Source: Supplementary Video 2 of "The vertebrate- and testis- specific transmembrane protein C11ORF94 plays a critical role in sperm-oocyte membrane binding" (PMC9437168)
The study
The authors make mice lacking C11orf94, a gene for a small transmembrane protein expressed in testis, and examine sperm and fertilization.

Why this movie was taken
It accompanies in vitro fertilization tests. Sperm from the cauda epididymis of wild-type (C11orf94+/+, top row) or knockout (C11orf94-/-, bottom row) males are incubated with oocytes from C57BL/6 females. Left column: cumulus-intact oocytes. Right column: ZP-free oocytes, with cumulus and zona pellucida (the oocyte's outer coat) removed by acid Tyrode's solution. The image is greyscale with no fluorescent marker; the round cells are oocytes. Fields of view differ between the first and last frames. Sperm and oocytes were co-incubated for 6-8 h in the assay, but the filming time, frame interval and scale are not given.

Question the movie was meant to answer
How do sperm of each genotype behave around oocytes with and without the zona pellucida, and do the genotypes differ?

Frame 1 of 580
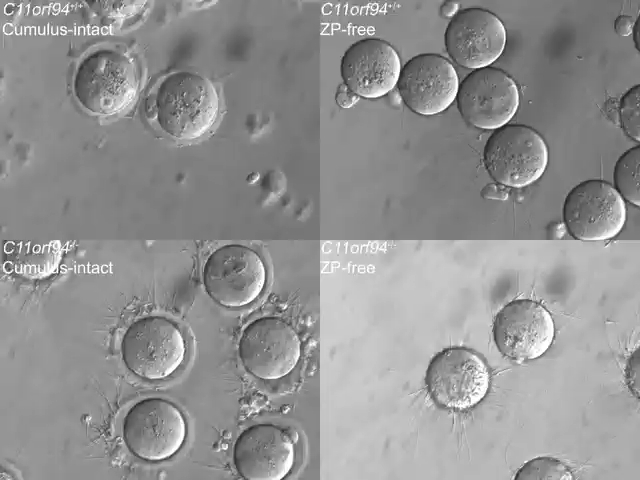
Each panel stages the last steps of mouse fertilization. Normally, sperm pass through the cumulus cells, bind the zona pellucida, undergo the acrosome reaction, cross the zona and meet the oocyte membrane, where sperm IZUMO1 docks on JUNO before the gametes fuse. Fusion triggers cortical granule release, whose protease ovastacin cleaves ZP2 so that the zona stops holding sperm, and the egg sheds JUNO. Removing the zona separates a penetration defect from one in membrane binding or fusion. Elsewhere, C11orf94 (Frey) acts in round spermatids, where it helps assemble IZUMO1 into large complexes; its loss leaves IZUMO1 amount and position in sperm normal (PMC9374335), so a late defect is plausible.

Incubation is evidently under way: the cumulus has largely dispersed, leaving clumps of cells. Knockout sperm clearly bind, their tails radiating from several zonae and densely from the naked oocytes. Wild-type eggs carry far fewer sperm. That fits blocks already raised by fertilization, with knockout sperm accumulating on unfertilized eggs, but sperm dose, washing or field choice could contribute. A body lies under the zona of one wild-type egg, but a round body also sits against one knockout egg inside its zona, so a polar body alone cannot separate the genotypes: the first one can survive on an unfertilized egg. One wild-type egg shows a ring-edged inclusion, not clearly a pronucleus, so fusion cannot be judged here.

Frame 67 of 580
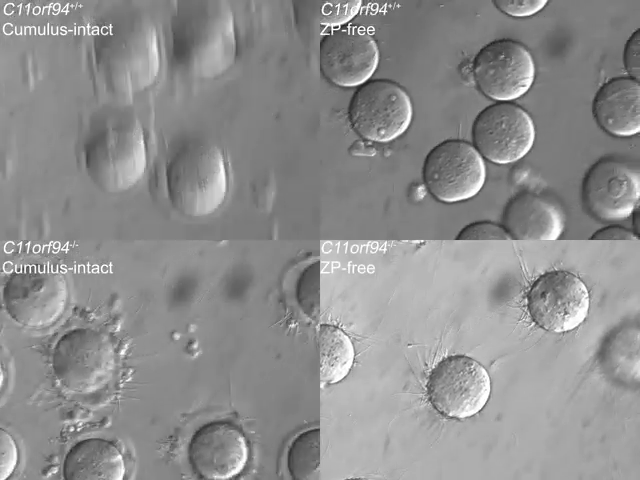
The wild-type eggs inside their zonae give the first sign of activation. As they sharpen, one shows a body lodged between membrane and coat and two ring-edged inclusions, each about a sixth of the egg's width. A second polar body with small early pronuclei would look like this, though a surviving first polar body and vacuoles could too. Only a few tails project from this zona and its neighbour's. The knockout egg with the round body also keeps it under its zona, so such bodies are not confined to wild type.

Knockout sperm stay attached in a dense fringe to several zonae and to the newly seen naked eggs, consistent with a defect after membrane attachment. The stage is moving, so eggs sliding past are not cell movement. Loading is uneven, with most tails on one side of some naked eggs. Elsewhere, fusion seldom occurs over the microvillus-free region above the meiotic spindle, which lacks JUNO and CD9 (PMC8404465); this might contribute, though focus and local sperm supply could too.

Wild-type sperm attach to bare membrane, but only a few tails persist per egg. Several of these eggs carry small attached bodies, possibly polar bodies. One shows a large round structure, sharp while the egg's outline is blurred, so it probably lies on the surface. No fusion event is visible.

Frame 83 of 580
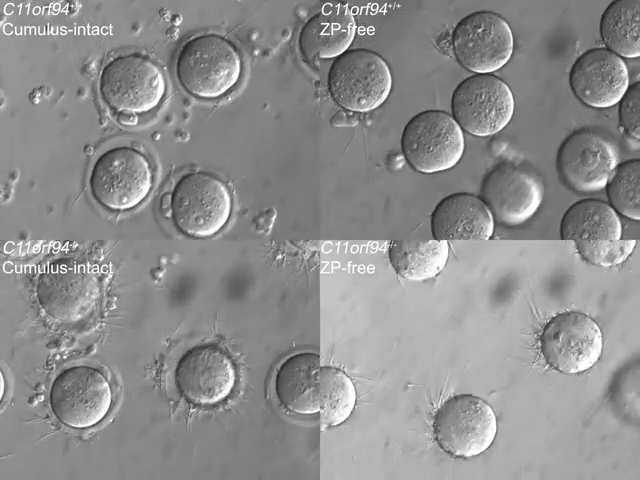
More wild-type eggs inside their zonae come into view beside the first pair, and they hold only a few sperm on the coat. Two now have a flattened body between egg and zona, most likely a polar body. A second polar body would mean that fusion had restarted meiosis, but a surviving first one would look similar. Other eggs here hold several small, round cytoplasmic inclusions that are not convincing pronuclei.

Knockout sperm still form a dense fringe on one zona, while neighbouring eggs carry fewer, so zona loading varies within this genotype too. On the naked eggs, knockout sperm stay anchored as the stage shifts, which indicates firm adhesion, though adhesion alone does not show whether membranes fuse.

The large round structure on a naked wild-type egg travels with that egg, so it is not loose debris. Fine tails cross it while the egg's edge stays blurred, again placing it on the surface as a polar body or other attached body.

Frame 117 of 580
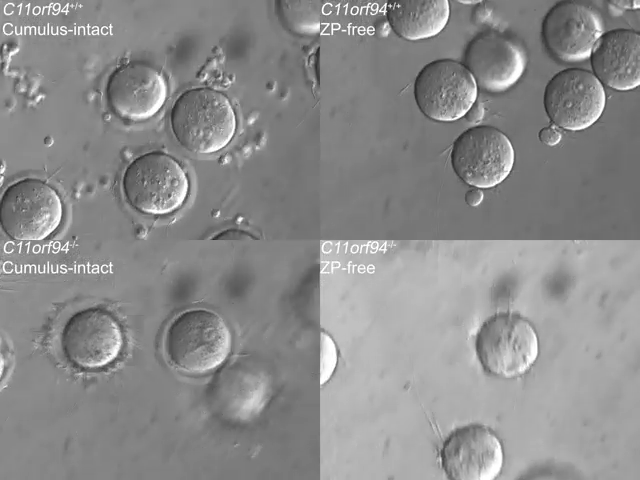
The wild-type gametes now offer better, still indirect, evidence of fertilization. Two naked eggs each carry a smooth, round body beside them that travels with the egg, as a polar body would. A first polar body is often lost when the zona is stripped, so these are more likely second ones, extruded after sperm entry restarts meiosis. Fragments remain possible. The next wild-type eggs inside their zonae again hold only a few sperm, consistent with a raised zona block.

Knockout sperm still cling to naked eggs, in one-sided tufts that stay anchored as the stage moves; stage blur makes the number of tails unreliable. On zonae, the contrast within this genotype sharpens: one egg keeps its dense fringe, while its neighbour has few sperm and shows a round, ring-like structure. That could be a pronucleus or an overlying body, so sperm load alone cannot say which eggs fused. No sperm is seen entering an egg.

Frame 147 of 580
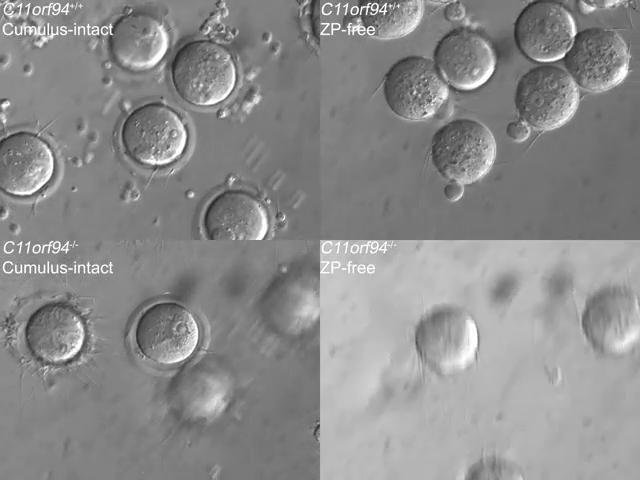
The wild-type naked eggs give a firmer hint of activation. As focus shifts through them, the egg bearing a small attached body shows a round, ring-edged structure within its outline, and it stays there over several views. A pronucleus beside a second polar body would look like this, though a vacuole or overlying body remains possible. The large round structure on a neighbouring egg disappears with the same refocusing, supporting a surface body.

In the knockout, the ring on the sparsely loaded egg persists and travels with it. It belongs to the egg, either as a pronucleus or as a polar body seen face-on; at about a fifth of the egg's width, size does not decide. If a pronucleus, this egg was activated, by a sperm or spontaneously. Its neighbour keeps its dense fringe, and knockout sperm remain rooted in tufts on naked eggs, whose granular cytoplasm shows no clear pronucleus while sharp.

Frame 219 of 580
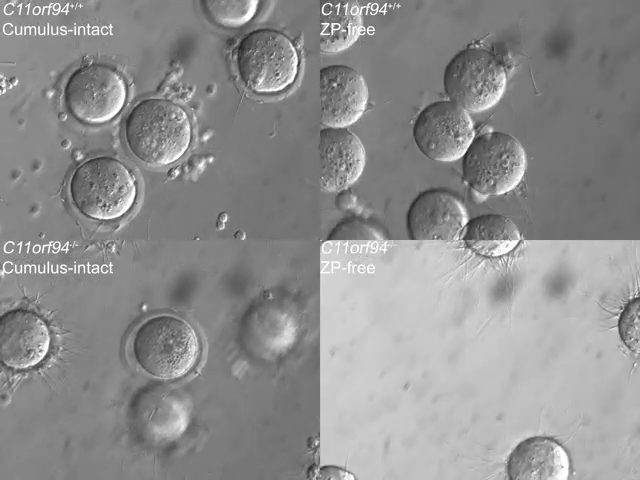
The wild-type naked eggs strengthen the case for activation. The egg with the attached body keeps its ring-edged structure, sometimes with a second, fainter ring, and a neighbouring egg shows a similar ring as it comes into focus. Two pronuclei would indicate that sperm and egg chromatin had both decondensed and gained envelopes, but vacuoles can look alike without DNA staining. Wild-type sperm binding also varies more than I implied: one newly seen naked egg carries a tuft of tails and debris, and an egg in its zona has material on two sides.

In the knockout, the sparsely loaded zona-intact egg loses its ring while its granular cytoplasm stays sharp. Its position relative to its blurred neighbour has changed, so rolling or refocusing probably hid the ring; breakdown of a pronucleus cannot be inferred. Knockout sperm still form long, one-sided tufts on naked eggs, showing stable adhesion without evidence of fusion.

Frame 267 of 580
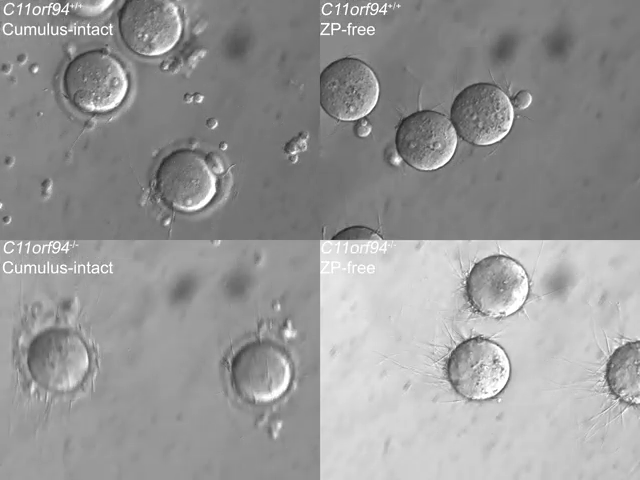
The newly surveyed wild-type naked eggs make meiotic completion more likely. Three neighbours each carry a smooth, round body that stays with its egg through the stage movement, beside only a few sperm tails. This recurrence fits second polar bodies released after fusion-triggered calcium signals restart meiosis, although fragments or retained first polar bodies remain possible. A newly seen wild-type egg inside its zona also has a sizeable body pressed between egg and coat, most likely a polar body; a neighbour shows ring-edged inclusions that could be pronuclei or vacuoles.

Knockout sperm again crowd several zonae and naked eggs. One naked egg has tails around most of its visible rim, so one-sided tufts are not the general pattern, and a microvillus-free patch need not explain them. None of the sharply viewed knockout naked eggs shows a clear attached body. That fits adhesion without activation, but tails or egg orientation could hide one, and fusion itself remains unseen.

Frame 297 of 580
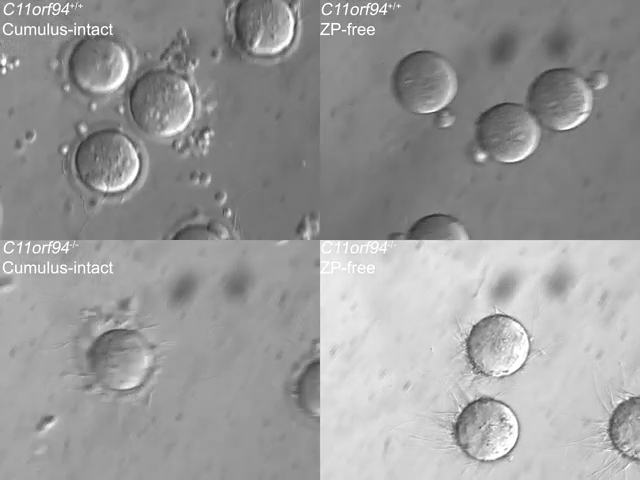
The gametes show no new step of fertilization here; the survey mostly holds and re-examines the same eggs. Knockout sperm remain rooted in the naked eggs, their long tails keeping much the same directions as the eggs shift, so adhesion outlasts the handling. These eggs still show no clear polar body. The dark patch in the middle of one stays behind when the egg moves, so it is an optical shadow, not a nucleus. The knockout zona in view also keeps its full crown of sperm and debris, as expected if no zona block has been raised.

Each of the three wild-type naked eggs keeps its round body, supporting firm attachment and probably meiotic completion. While sharp, however, their cytoplasm contains several small round inclusions, more than two pronuclei would explain, so some are probably vacuoles or vesicles. The wild-type eggs inside zonae are a group seen before, back in view with the same few sperm as far as stage blur allows, so they add no new examples.

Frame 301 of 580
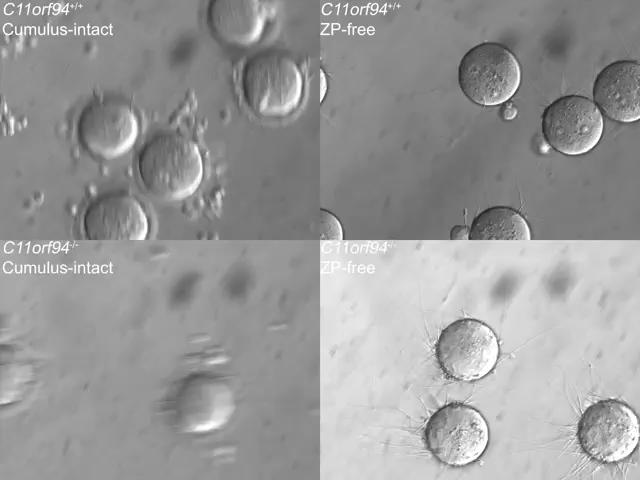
No new step of fertilization occurs over these few frames; the same gametes simply become easier to read as the stage slows. The wild-type naked eggs do hold sperm: a few fine tails now show on a fourth egg, appearing as it sharpens, so they were hidden by blur rather than newly bound. That egg also has a round body against its side. On the others the bodies keep their places, which again favours polar bodies. One egg shows two larger round inclusions near its centre, possibly a pronuclear pair, but its neighbour's scattered small ones look more like vacuoles or vesicles.

A third knockout naked egg, now fully visible, carries long tails around much of its rim and no clear polar body. The contrast in sperm load therefore survives with both sets of naked eggs sharp, still fitting adhesion without activation. A newly seen wild-type egg inside its zona has a body pressed to its side, probably a polar body. Knockout zona-intact eggs are too motion-blurred to assess.

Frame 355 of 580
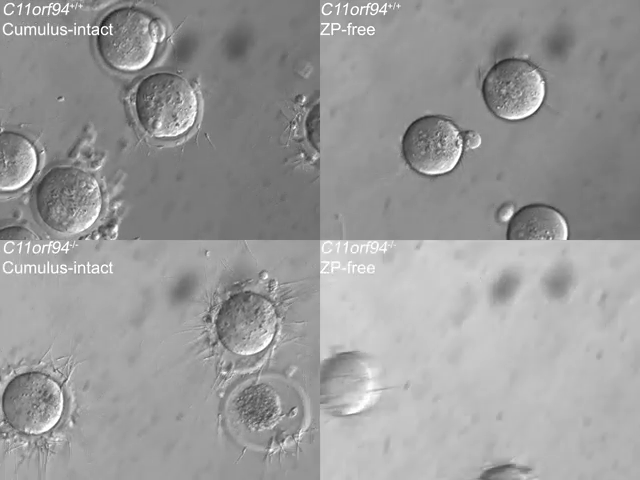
No fusion or entry occurs here, but sharper focus on the wild-type zonae changes my reading of sperm binding. One egg reveals tails radiating from much of its coat as the focal plane shifts, and a neighbour entering view carries a dense tuft. I therefore understated wild-type zona binding: sparse loading is not uniform, and any zona block may be late, partial or absent in some eggs. Another egg has a clear rounded body between membrane and zona, probably a polar body.

In the knockout, two zonae hold thick crowns, but a third egg has shrunk into a coarse, granular mass inside a wide perivitelline space. This egg is probably degenerating, perhaps from ageing or handling damage. Its zona bears relatively few sperm, so low loading alone does not signify fertilization.

Two of the wild-type naked eggs now in view carry attached bodies, repeating the likely polar-body pattern. Knockout sperm stayed anchored to the naked eggs until the stage moved away.

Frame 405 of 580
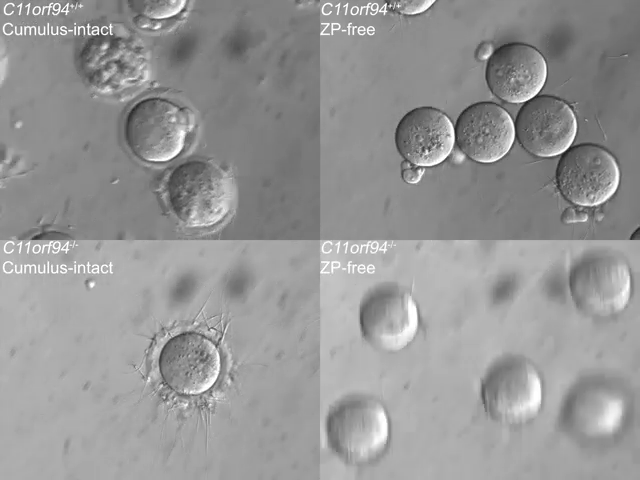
The naked eggs of both genotypes come back into view, so this is a second look at earlier examples. The wild-type group is the chain from the start of the survey. One egg with a round body shows two larger round inclusions near its centre as focus sharpens, possibly a pronuclear pair beside a polar body. The egg with the lobed bodies holds two ring-edged inclusions. Multiple lobes could be first and second polar bodies, a divided first one, or fragments. The bodies keep their places between visits, so they are firmly attached. Few tails remain on most of these eggs, as expected if the membrane block has followed fusion.

Two knockout eggs, recognizable by a clump of debris and a forked strand near them, still hold their tails on this return. Adhesion has therefore outlasted the interval between visits, although its length is unknown. Other knockout naked eggs are too blurred to judge. The knockout zona with a full crown is one already seen, its crossed tails unchanged.

Inside its zona, one wild-type egg holds a rounded to lobed body against its side, probably polar body material. Its neighbour is a coarse, lumpy mass, either fragmenting or covered by cumulus cells. If fragmenting, egg loss is not confined to the knockout. No fusion is caught.

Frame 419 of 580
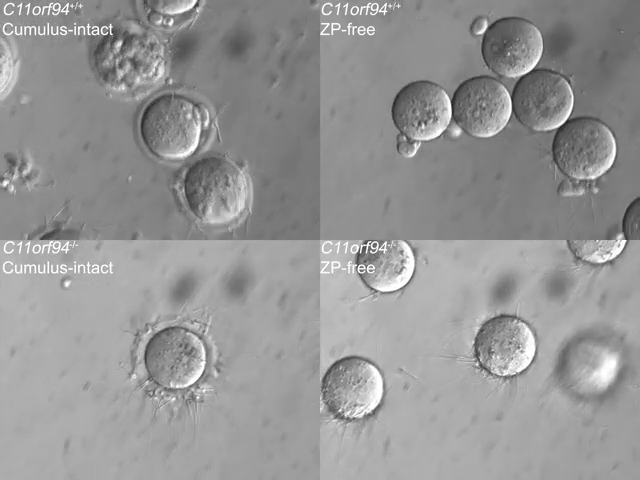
The knockout sperm prove still anchored now that their naked eggs are sharp again. These are probably eggs from early in the survey, with the same debris-bearing neighbour and the same egg lying out of focus, so their sperm have stayed on between visits. Tails radiate around much of one egg's rim and mainly from one side of another, while a third shows few, so loading looks uneven in a single focal plane. The tufts point in new directions, as they would if the eggs had rolled. The two eggs seen most fully have granular cytoplasm and no clear attached body or pronucleus, which again fits adhesion without activation.

The wild-type naked eggs show no new step. The egg beside the lobed bodies keeps a ring-edged inclusion on each side of its cytoplasm as focus shifts. These could be separated pronuclei, but their small size also fits vacuoles. This egg still carries several tails, so any membrane block has not cleared bound sperm. One unattached wild-type sperm nearby keeps its head in place while its tail repeatedly appears and disappears, so it is probably rocking or beating weakly without progressing.

The knockout zona keeps its crown, and the wild-type egg with probable polar-body material has only a few sperm on its zona.

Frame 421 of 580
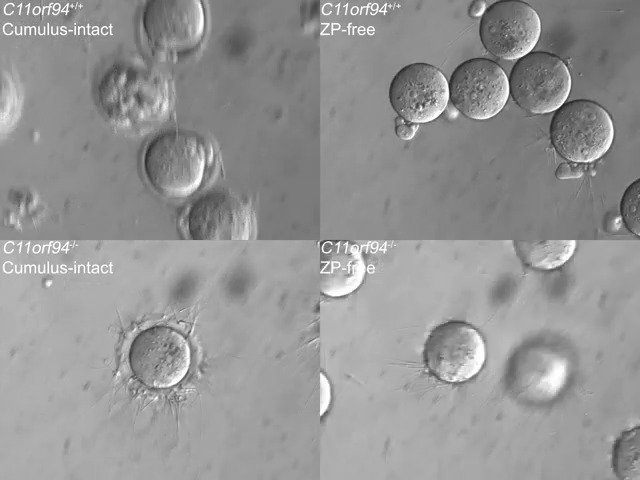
No fusion or new binding occurs over these two steps. Knockout sperm still grip their naked egg: a bundle of tails on one side keeps its root and direction as the egg shifts, while the finer tails fade with stage blur rather than detaching. A thin filament lying free between these eggs, probably an unattached sperm, moves almost exactly with them, and a similar one lay beside the same egg early in the survey, so it shows no swimming of its own. The knockout zona keeps its full crown, with long tails still projecting from it.

The wild-type naked eggs sharpen, and the one beside the lobed bodies shows the fan of long tails it already carried at the first visit. Sperm can therefore stay on a probably activated egg, which makes sparse binding a weak sign of fertilization. Small ring-edged inclusions are clearer in several of these eggs, but remain too variable to call pronuclei. The next egg in the row re-enters with its round body beside it, as before.

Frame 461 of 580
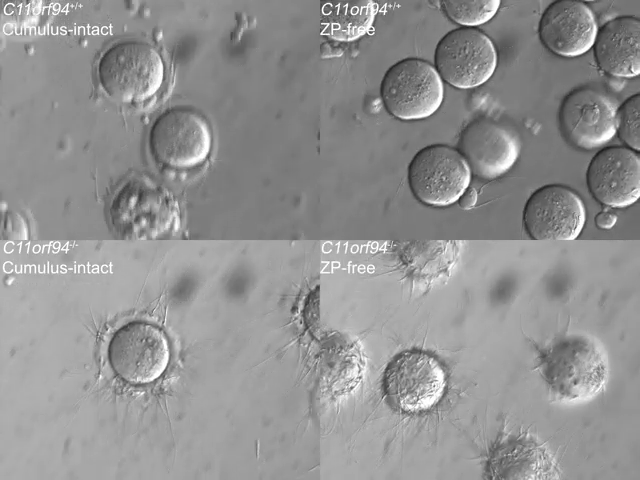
The knockout sperm prove far more abundant on the naked eggs than their rims suggested. As focus rises, the egg previously too blurred to judge shows tails over its surface and around its rim, and its neighbour, seen earlier with a one-sided bundle, turns out to be thickly covered. These sperm were revealed, not newly bound, so I overstated uneven loading from single focal planes. Such accumulation fits retained adhesion without a membrane block, but the mat of sperm could hide a polar body. The knockout zona keeps its crown.

The wild-type naked eggs are again a group filmed on the first pass, now at a comparable focus, and they look unchanged: mostly smooth surfaces, few sperm and the same attached bodies. The large surface structure crossed by tails is still on its egg. Several eggs carry round bodies, probably polar bodies, and one has tails running from beside its body. A wild-type egg inside its zona has two small bodies against it, possibly both polar bodies or fragments. Its lumpy neighbour, now sharper, looks more clearly fragmented. No fusion is visible.

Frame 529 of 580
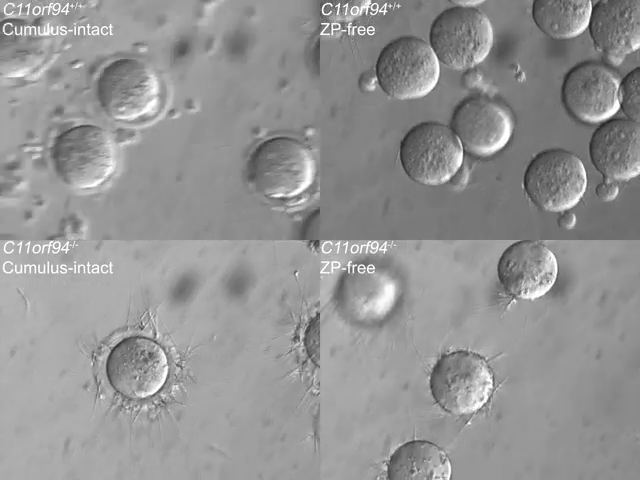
Several wild-type eggs show material consistent with completed meiosis, but no fusion event is caught. One egg holds two distinct round bodies side by side beneath its zona, another holds an oval body, and a third a flattened one. Paired bodies fit first and second polar bodies, although a divided first polar body would look similar. The third egg also shows two larger round inclusions, possibly pronuclei. The lumpy neighbour is now sharp: irregular pieces fill its coat, so it has probably fragmented.

On the naked wild-type eggs, the round, tail-associated structure on one disappears as focus drops, so it lies on the surface and is not a pronucleus.

The knockout naked eggs look less crowded only because focus has left their upper surfaces, and the thickly covered one is now too blurred to show tails. Another egg's tuft swings around its rim, probably as the egg rolls, yet keeps its root, indicating firm adhesion. The knockout zona retains its crown, and its egg shows no clear polar body.

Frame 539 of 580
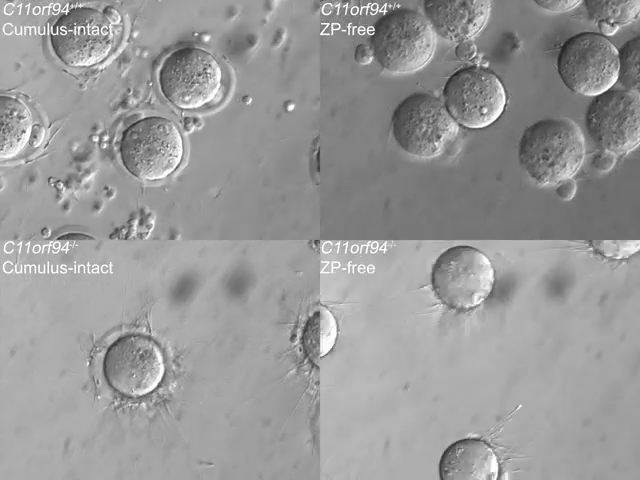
No fusion is caught, but the newly surveyed wild-type eggs inside their zonae again look as if many have completed meiosis. As stage blur clears, one egg shows an oval body pressed between membrane and coat, another a rounded body near its edge, and a third a pale crescent that could be a flattened polar body or simply perivitelline space. A fourth contains two larger ring-edged inclusions near its margin, possibly pronuclei. Sperm tails lie along the coat beside the oval body, so probable activation and retained zona sperm can coexist.

On the naked wild-type eggs, the round bodies hold their places as focus shifts. The egg that sharpens contains many scattered inclusions, which favours vacuoles over a pronuclear pair.

The knockout survey sweeps quickly to what are probably different naked eggs. Each carries long tails, including a projecting bundle. The fully visible egg shows no clear polar body, but the one with the bundle, cut off by the field edge, has a pale shape against its side that could be one, so adhesion without activation cannot be claimed for it. The knockout zona keeps its crown, softened by focus.

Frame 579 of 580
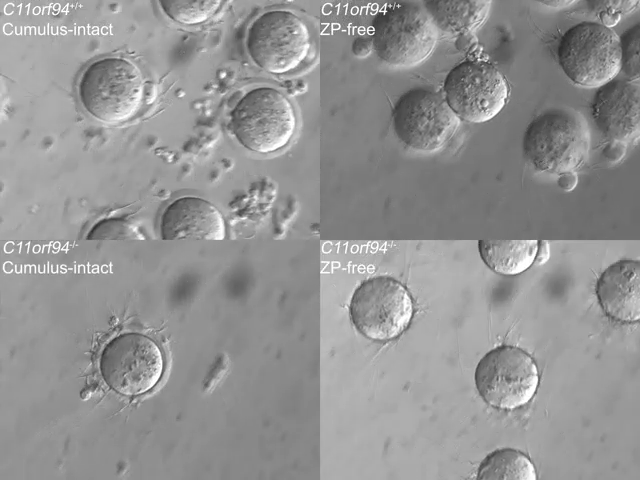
The final knockout eggs weaken the clean contrast I drew between genotypes. The naked egg with the projecting bundle comes fully into view, and the pale shape against its side is a smooth round body that moves with it. This egg held knockout sperm, yet bears the kind of body I read as a polar body in wild type. It could be a retained first polar body or a fragment, but activation, by a sperm or spontaneously, cannot be excluded. A newly surveyed egg shows a ring-edged inclusion near its margin, a pronucleus or a vacuole. These new eggs still hold tails around their rims, and a new knockout zona carries sperm and cell clumps, mostly over one side.

The wild-type egg with the oval body comes fully into view, with that body lodged beneath a zona still bearing sperm. A neighbour shows a pale, lens-shaped body or space beneath its coat.

Overall, the movie establishes that knockout sperm adhere to zona and membrane. A fusion defect is plausible, but no fusion was seen and DNA staining would be needed to score fertilization.

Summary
In mouse fertilization, sperm bind the zona, cross it, attach to the egg membrane and fuse. Fusion restarts meiosis, releasing a second polar body, and raises blocks to further sperm. No filming interval is given, so times here are frame numbers. The movie surveys incubated eggs; changes of position and focus account for most differences between frames.

Knockout sperm were attached to zonae and naked eggs from frame 1 to 579, often densely, and stayed rooted as eggs shifted (297–301, 419–421). Refocusing at 461 revealed more of them. Wild-type naked eggs usually kept fewer tails, and many carried round bodies, probably polar bodies (147, 301, 405–421). Much of the survey is a second visit. The wild-type naked eggs of 1, 83 and 147 return at 413, 461 and 560, and knockout naked eggs of 152 and probably 50 return at 380 and 413. Recurrence therefore overstates the number of examples, but shows that attached sperm and bodies persist. Wild-type zonae varied, some holding many sperm (355). Bodies lay beneath wild-type zonae throughout (60, 83, 267, 479–579), beneath one knockout zona (1–50) and against one knockout naked egg (539–579). No fusion was seen.

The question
The movie answers partly. It clearly shows that knockout sperm attach to the zona and, when the zona is removed, to the egg membrane (1, 301, 421, 579). The genotypes differ on naked eggs: knockout sperm usually form fuller fringes, while wild-type eggs more often carry probable polar bodies (147, 301, 421). On zonae the difference is weaker, because loading varies in both genotypes (147, 355, 579). This pattern fits a knockout defect after membrane attachment, probably at fusion, with wild-type eggs activated and blocked. An independent knockout also bound eggs but failed to fertilize them, with or without the zona (PMC9374335). The movie does not prove a fusion defect: no sperm entry, stained pronuclei, counts or matched sperm doses are shown. Nor can it say whether attached sperm are acrosome-reacted. In Izumo1-knockout mice, acrosome-intact sperm on the membrane hid a loss of binding by reacted ones (PMC8790511), so productive binding could also be impaired here.

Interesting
1. Attached knockout tails change direction only slightly while the stage rests (233–247), and a free knockout filament does not swim (413–421). Elsewhere, fusion is linked to vigorous tail beating that rocks the sperm head (PMC12894720). These sperm may simply be tired late in incubation, since free wild-type sperm also fail to progress (404–416). Confidence is low. High-speed filming of both genotypes soon after insemination would test this.

2. Some wild-type eggs with probable polar bodies still hold sperm, on the zona (539, 579) or the naked membrane (1, 421). The blocks may be late or incomplete, or sperm bound earlier may persist. Confidence is moderate for the retained sperm, low for the cause. ZP2 cleavage assays and adding labelled sperm after fertilization would separate these.

3. Knockout eggs show a round body under a zona (1–50), another on a naked egg (539–579), and a ring-edged inclusion (147). Retained first polar bodies, rare fusion, spontaneous activation or a vacuole could explain them. Confidence is low. Hoechst dye-transfer, pronuclear staining and no-sperm controls would distinguish these.

